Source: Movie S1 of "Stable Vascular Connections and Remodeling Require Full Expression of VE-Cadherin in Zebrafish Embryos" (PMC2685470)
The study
The authors inject zebrafish embryos at the 1- to 4-cell stage with different doses of splice-blocking morpholinos against VE-cadherin, an adhesion protein of endothelial cell junctions, and study how the blood vessels develop.

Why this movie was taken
It is the control recording for movies of morpholino-injected embryos at the same age. The embryo is a control, described in the text as injected with a 5-base mismatch control morpholino (ctrlMO); the dose for this movie is not stated. It is 30 hours post-fertilization, alive, anaesthetized and mounted in 2% methylcellulose. It is a single-panel, transmitted-light video taken through a stereomicroscope with a colour video camera; there is no fluorescent marker. Lateral view, anterior to the left; the head with the eye, the yolk and the front part of the trunk are in the field. No clock or scale bar is visible in the first and last frames, and the frame interval is not stated.

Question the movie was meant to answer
What are the heart and the blood cells in the head and trunk doing in a control embryo at this age?

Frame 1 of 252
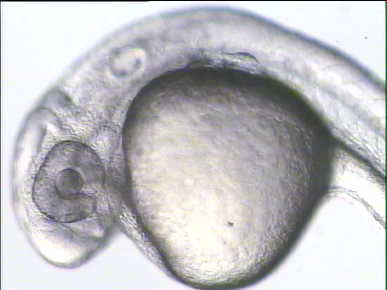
A 30-hour zebrafish embryo has only recently started its circulation, and still gets its oxygen largely by diffusion; embryos without circulation survive for days (PMC7969590). Its heart is still a simple tube, lying in the narrow space between the head and the anterior yolk. At this stage, known from other work, myocardial contraction drives primitive red cells out through the aortic arches to the head and dorsal aorta; they return through the cardinal veins and across the yolk in the common cardinal veins to the heart's inflow. Endothelial cells line this circuit and the heart's interior, and VE-cadherin holds their junctions together. Since the mismatch morpholino should leave VE-cadherin intact, this embryo sets the baseline for whether the heart beats and blood cells travel when those junctions form normally.

The embryo looks healthy: the lens sits in an optic cup with its choroid fissure still visible, the otic vesicle is a clear sac, and the tissue is translucent with little pigment, so blood movement should be visible without a label. The pericardial region is slim, with no obvious fluid swelling. Grainy, refractile texture along the strip between head and yolk may include blood cells near the heart's inflow, but hatching gland cells, which are granular and refractile and lie on the pericardial surface of the yolk (PMC5412296), would look similar. A single frame cannot separate them or show beating or flow.

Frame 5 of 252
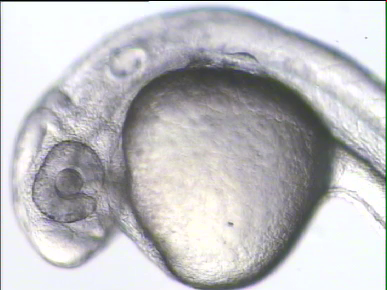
The heart is beating and blood is already circulating in these first frames. Between the eye and the anterior yolk, tissue level with the lens darkens and closes into a narrow band against the yolk, while the tissue just above it pales. On the strip running down the yolk, the bright glints lose their sharpness. The eye, lens and otic vesicle stay in place, so the movement belongs to the heart region rather than to a twitch or drift of the embryo. The darker band could be tube filled with primitive red cells or myocardium thickening as it shortens; these frames cannot separate the two.

Blood cells can be followed outside the heart. A train of cells runs in the vein that curves over the eye, probably the primordial midbrain channel, heading back toward the ear. Cells in the posterior cardinal vein of the trunk move headward, and others drift down over the yolk in the broad common cardinal vein. All three are venous return toward the heart, so head and trunk loops are both open. At the inflow strip the cells do not advance and may slip back slightly, as expected if the valveless venous end is contracting.

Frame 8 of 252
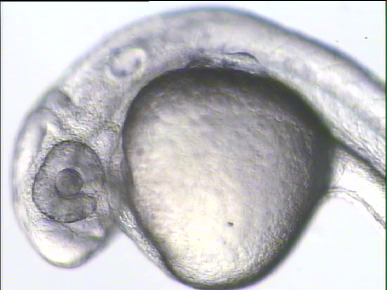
The heart tube moves on to another phase of its beat, and the change passes from the yolk-side strip toward the upper part of the tube. On the strip, the glints lost earlier return first and strengthen over the next frames. Slightly later, behind the upper eye, a small rounded outline swells and pales against the yolk while the dark band persists below it. The eye holds still, but the yolk margin behind the heart darkens and gives way slightly, probably because the filling tube presses on it.

Blood cells on the yolk side of the strip now step toward the heart. The venous end therefore appears to draw blood in as the upper tube moves, as expected if contraction travels from the venous end toward the outflow. At this age, known from other work, the tube beats as such a wave before valves form. The bulge is probably wall displaced by blood or by the contraction itself; which one is not resolved. One recovery supports a beat, but repetition is still needed to show rhythm. The veins over the eye, along the trunk and across the yolk keep carrying cells toward the heart, and cells in the dorsal aorta move tailward.

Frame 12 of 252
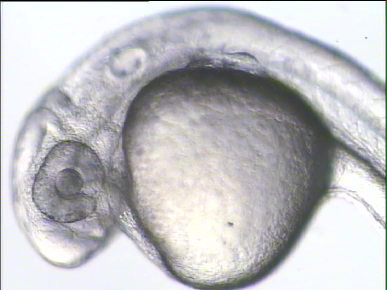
The heart tube passes the midpoint of its cycle. The pale area behind the upper eye moves up toward the outflow, and darker, curved outlines rise into its place at lens level, while the tube's lower end pales slightly next to the strip. The activity thus keeps climbing away from the venous end, in keeping with the wave suggested earlier. The heart region does not yet look as it did at the start, so one beat is not complete.

On the strip, the glints gather into a sharp cluster that stays put, and they form the same pattern of spots as in the first frame. Circulating red cells would not return to the same places, so these are fixed refractile cells that the beating heart tilts or pulls out of sharpness. They are probably hatching gland cells, which lie on the pericardial surface and are packed with refractile granules (PMC5412296). The blood cells are the darker grains on the yolk side of the strip, which step toward the heart and then slow. The veins of the head, trunk and yolk keep delivering cells to the heart.

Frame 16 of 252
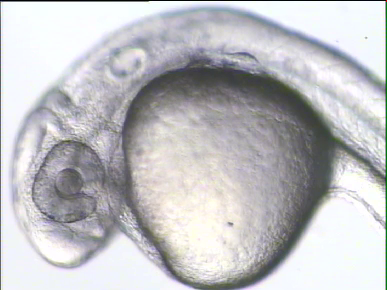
The heart tube completes its first full cycle. By the end of this interval the tissue behind the eye again looks as it did in the first frame, 15 frames earlier. As it gets there, the yolk margin behind the tube brightens, as if the tube were easing off the yolk, and the curved outlines at lens level break up. The glints on the strip stay sharp and in place, so the next contraction has not yet reached them. With the frame interval unknown, this spacing cannot be turned into a heart rate.

A return to the starting state favours pacemaker-driven contraction of the myocardium over a chance tissue movement. The blood cells waiting at the inflow barely move in this phase, so the venous end takes blood in during only part of the cycle. Cells in the head vein over the eye and in the posterior cardinal vein keep moving, so venous return does not stop between beats. Movement in the dorsal aorta cannot be followed in these frames, which would fit a pause between arterial pulses.

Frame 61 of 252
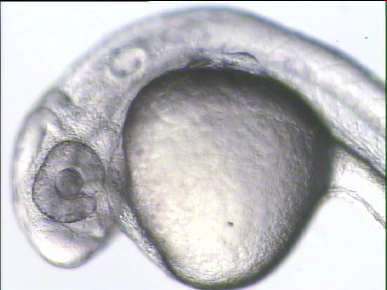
The heart tube is still beating, and the tissue around it is unchanged after three more beats. In each one the glints on the strip blur for a few frames and then sharpen again in the same places, and the tissue behind the upper eye pales soon after the blur. The interval between beats is again 15 frames, which supports a sustained pacemaker-driven beat, though not yet a rate in beats per minute.

Circulation keeps pace with it. Cells in the head vein travel over the eye toward the ear, advancing about a third of an eye diameter per beat. Cells in the posterior cardinal vein run headward faster, well over half an eye diameter per beat, while cells in the dorsal aorta move tailward in bursts. The broad common cardinal vein carries its cells down the yolk more slowly, as expected where the return spreads into a wide channel.

The pericardial space remains slim, and no blood visibly accumulates on the strip or in the tube. Inflow and output are therefore probably balanced, as expected with an intact endothelial lining, although the interval is too short to exclude slow leakage or swelling.

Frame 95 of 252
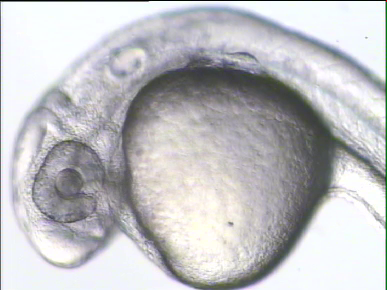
The heart tube keeps the same beat through roughly two more cycles, and the surrounding tissue has not visibly changed. In the latest cycle, the glints on the strip sharpen and hold for about half the cycle, the band behind the choroid fissure darkens, and the glints blur again by the last frame. The spacing is still about 15 frames, which favours a steady pacemaker rhythm. Since the glints are the same fixed spots each time, their blurring reports the venous end moving the tissue over it, not red cells leaving.

The blood cells themselves move on the yolk side of the strip. They advance toward the heart once per beat, soon after the blur, then stall. The venous end thus probably refills early, as its wall relaxes, rather than during the whole time the glints are sharp.

The pericardial space is still slim and no blood pools beside the tube, so there is no visible sign of failing pumping or gross leakage. Cells continue toward the heart in the vein over the eye, the posterior cardinal vein and the yolk, and tailward in the dorsal aorta, so both the head and trunk loops are working.

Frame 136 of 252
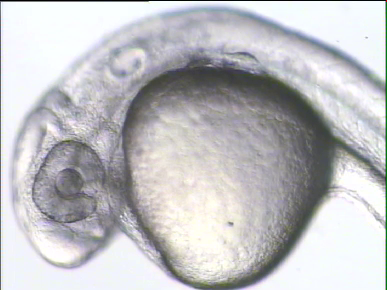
The heart tube keeps beating at the same pace through nearly three more cycles, with no lasting change in the surrounding tissue. In the latest cycle, the band behind the choroid fissure is darkest against the yolk two or three frames before the glints on the strip are most blurred. The pale, rounded outline then returns behind the upper eye about five frames after the blur, while the glints are still recovering, and they stay sharp for about half the cycle.

This order fits a contraction that starts at the venous end and reaches the upper tube later. Blood cells at the inflow add to it: they advance toward the heart as the upper tube pales, then wait. The upper outline is probably the tube expanding as it receives blood, although wall displacement alone could produce it.

The pericardial space is still slim and no blood has pooled, consistent with stable pumping and an intact endothelial lining. Cells keep passing over the eye toward the ear, headward in the posterior cardinal vein and tailward in the dorsal aorta, so the heartbeat is moving blood around the body.

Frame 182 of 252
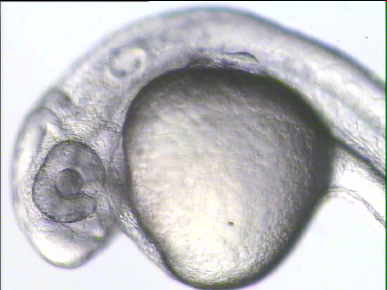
The heart tube is still beating steadily through about three more cycles, and the tissue around it has not changed. At the matching phase of the beat, the pericardial space is as slim as before and no blood has collected beside the tube or on the strip, so nothing suggests that pumping is failing or blood is leaking on this timescale.

In the latest cycle the glints on the strip fade within a few frames and then recover. The pale, rounded contour behind the upper eye stands out most as they recover, then gives way to darker tissue while the glints stay sharp. The venous end thus still changes before the upper tube, which supports a contraction wave travelling toward the outflow. The contour is probably the upper tube expanding as it receives blood, although wall movement alone could produce it.

The two trunk vessels behave differently. Cells in the dorsal aorta move tailward in bursts tied to the beat, whereas cells in the posterior cardinal vein return headward at nearly the same speed throughout. The pulse has therefore been smoothed out by the time blood reaches the veins, probably by wall elasticity and by the resistance of the vessels in between. The head vein over the eye also keeps flowing between beats.

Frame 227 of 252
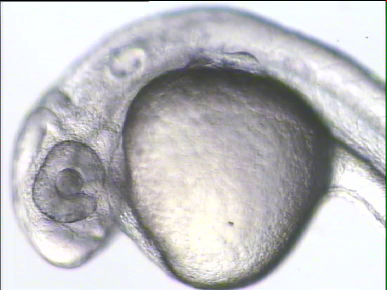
The heart tube keeps its rhythm through about three more beats, and the tissue around it shows no lasting change. The latest cycle again takes about 15 frames, so the pacemaker interval has stayed nearly constant since the early beats, with no sign of a pause or of slowing under anaesthesia.

The order of events within the beat also repeats. The band behind the choroid fissure darkens, and the glints on the strip fade just after it. As they recover, the pale, rounded contour swells behind the upper eye, then gives way to darker tissue while the glints stay sharp. This fixed lag between the venous end and the upper tube supports orderly conduction through the myocardium.

The pump is filling and emptying the circuit: cells stream over the eye toward the ear, headward along the posterior cardinal vein and down the yolk to the inflow, at the same speeds as in earlier beats. The dorsal aorta still carries cells tailward, though they are harder to follow here. The pericardial space remains slim and no blood has pooled, as expected if the endothelial lining is holding, although slow leakage cannot be excluded.

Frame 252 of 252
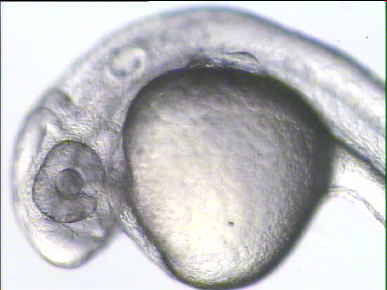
The heart tube is still beating as the recording ends, having completed a little under two more cycles at about 15 frames each. In the last cycle the glints on the strip stay sharp, weaken briefly just after the tissue behind the choroid fissure darkens, and recover within a few frames. The tissue behind the upper eye then pales while a dark patch persists at choroid-fissure level. This repeated order still favours a contraction wave running from the venous end, though blood filling and wall movement remain mixed in the contrast.

Over the whole movie, about 17 beats pass without a visible pause, pericardial swelling or pooled blood. Blood cells circulate to the end: they drain over the eye toward the ear, run tailward in the dorsal aorta and headward in the posterior cardinal vein, and descend the yolk to the inflow, where they advance once per beat. This control embryo therefore shows a working heart driving head and trunk circulation, as expected with VE-cadherin junctions intact. The glints are the same spots from first beat to last, so they are fixed surface cells, probably of the hatching gland, and not red cells.

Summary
In this 30-hour control embryo, the heart already works as a pump before it has visibly formed chambers, and blood circulates through head and trunk. Known from other work, pacemaker cells at the venous end trigger each beat, the myocardium conducts it toward the outflow, and primitive red cells are carried inside an endothelial lining joined by VE-cadherin.

The first cycle ran from frame 1 to 16: a band closed behind the eye and surface glints on the pericardial strip blurred in frames 1-5, the upper tube swelled and paled in frames 5-11, and the starting state returned by frame 16. About 17 beats follow each other at 15.0 frames (beat-to-beat variation about 0.6 frame) through frame 252. In each, slanted streaks climb from the yolk-side end toward the upper tube over about half a cycle, which supports a travelling contraction, although wall and blood remain mixed in the contrast.

In every interval cells drain over the eye toward the ear (about a third of an eye diameter per beat), return headward in the posterior cardinal vein (well over half an eye diameter per beat) and descend the yolk slowly in the broad common cardinal vein. Cells in the dorsal aorta move tailward in bursts tied to the beat. The pericardial space stayed slim and no blood pooled. Real times are unknown because the frame interval is not stated; a typical rate near 106 beats per minute at 24-30 hours (PMC13262856) would imply roughly 27 frames per second, which is only a guess.

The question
The movie answers it. The heart beats regularly throughout, with activity running from venous end toward outflow (frames 1-16 for the first cycle, frames 16-252 for its persistence). Blood cells circulate in the head and in the trunk from the first frames to the last, in opposite directions in aorta and cardinal vein, and they come back across the yolk to the heart. The aortic movement is the least clear, because it comes in pulses and its cells are faint. The flow is hard to see in widely spaced still frames but plain in consecutive ones. In the study's severe morphant recording the heart also beats, yet the same vessel routes show no cell movement, so a beating heart alone would not have answered the question. The bright glints on the strip are not red cells: the same spots return in the same places each beat, so they are probably hatching gland cells on the pericardial surface.

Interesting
1. The contraction seems to spend about half of each beat climbing the tube, with no clear pause along the way. This could mean slow, uniform conduction, since the delay between atrium and ventricle is reported only from 36 hours (PMC8558220). I am moderately confident; calcium or voltage imaging at known speed would test it.

2. Blood enters the heart in steps. Cells at the inflow advance for about seven frames after the glints blur, stall for about four, and appear to slip back for about two just before the next blur. The venous end may refill early as it relaxes and push a little blood backward when it contracts without valves. My confidence is moderate for the steps and low for the reflux, because the wall also moves. High-speed imaging of gata1-labelled red cells with labelled myocardium would separate these.

3. Aortic flow is pulsatile but posterior cardinal flow is nearly steady. Elastic walls and the resistance of the vessels in between probably smooth the pulse. I am fairly confident of the contrast, not of its cause. Comparing pulse damping in mild VE-cadherin morphants, whose circulation is open, would test whether junctions affect it.

4. The cycle length hardly varies under anaesthesia, suggesting a stable pacemaker early in cardiac development. I am fairly confident of the regularity within this short recording, but not of its cause. Recording known-rate movies across anaesthetic doses would show whether rhythm depends on the drug.

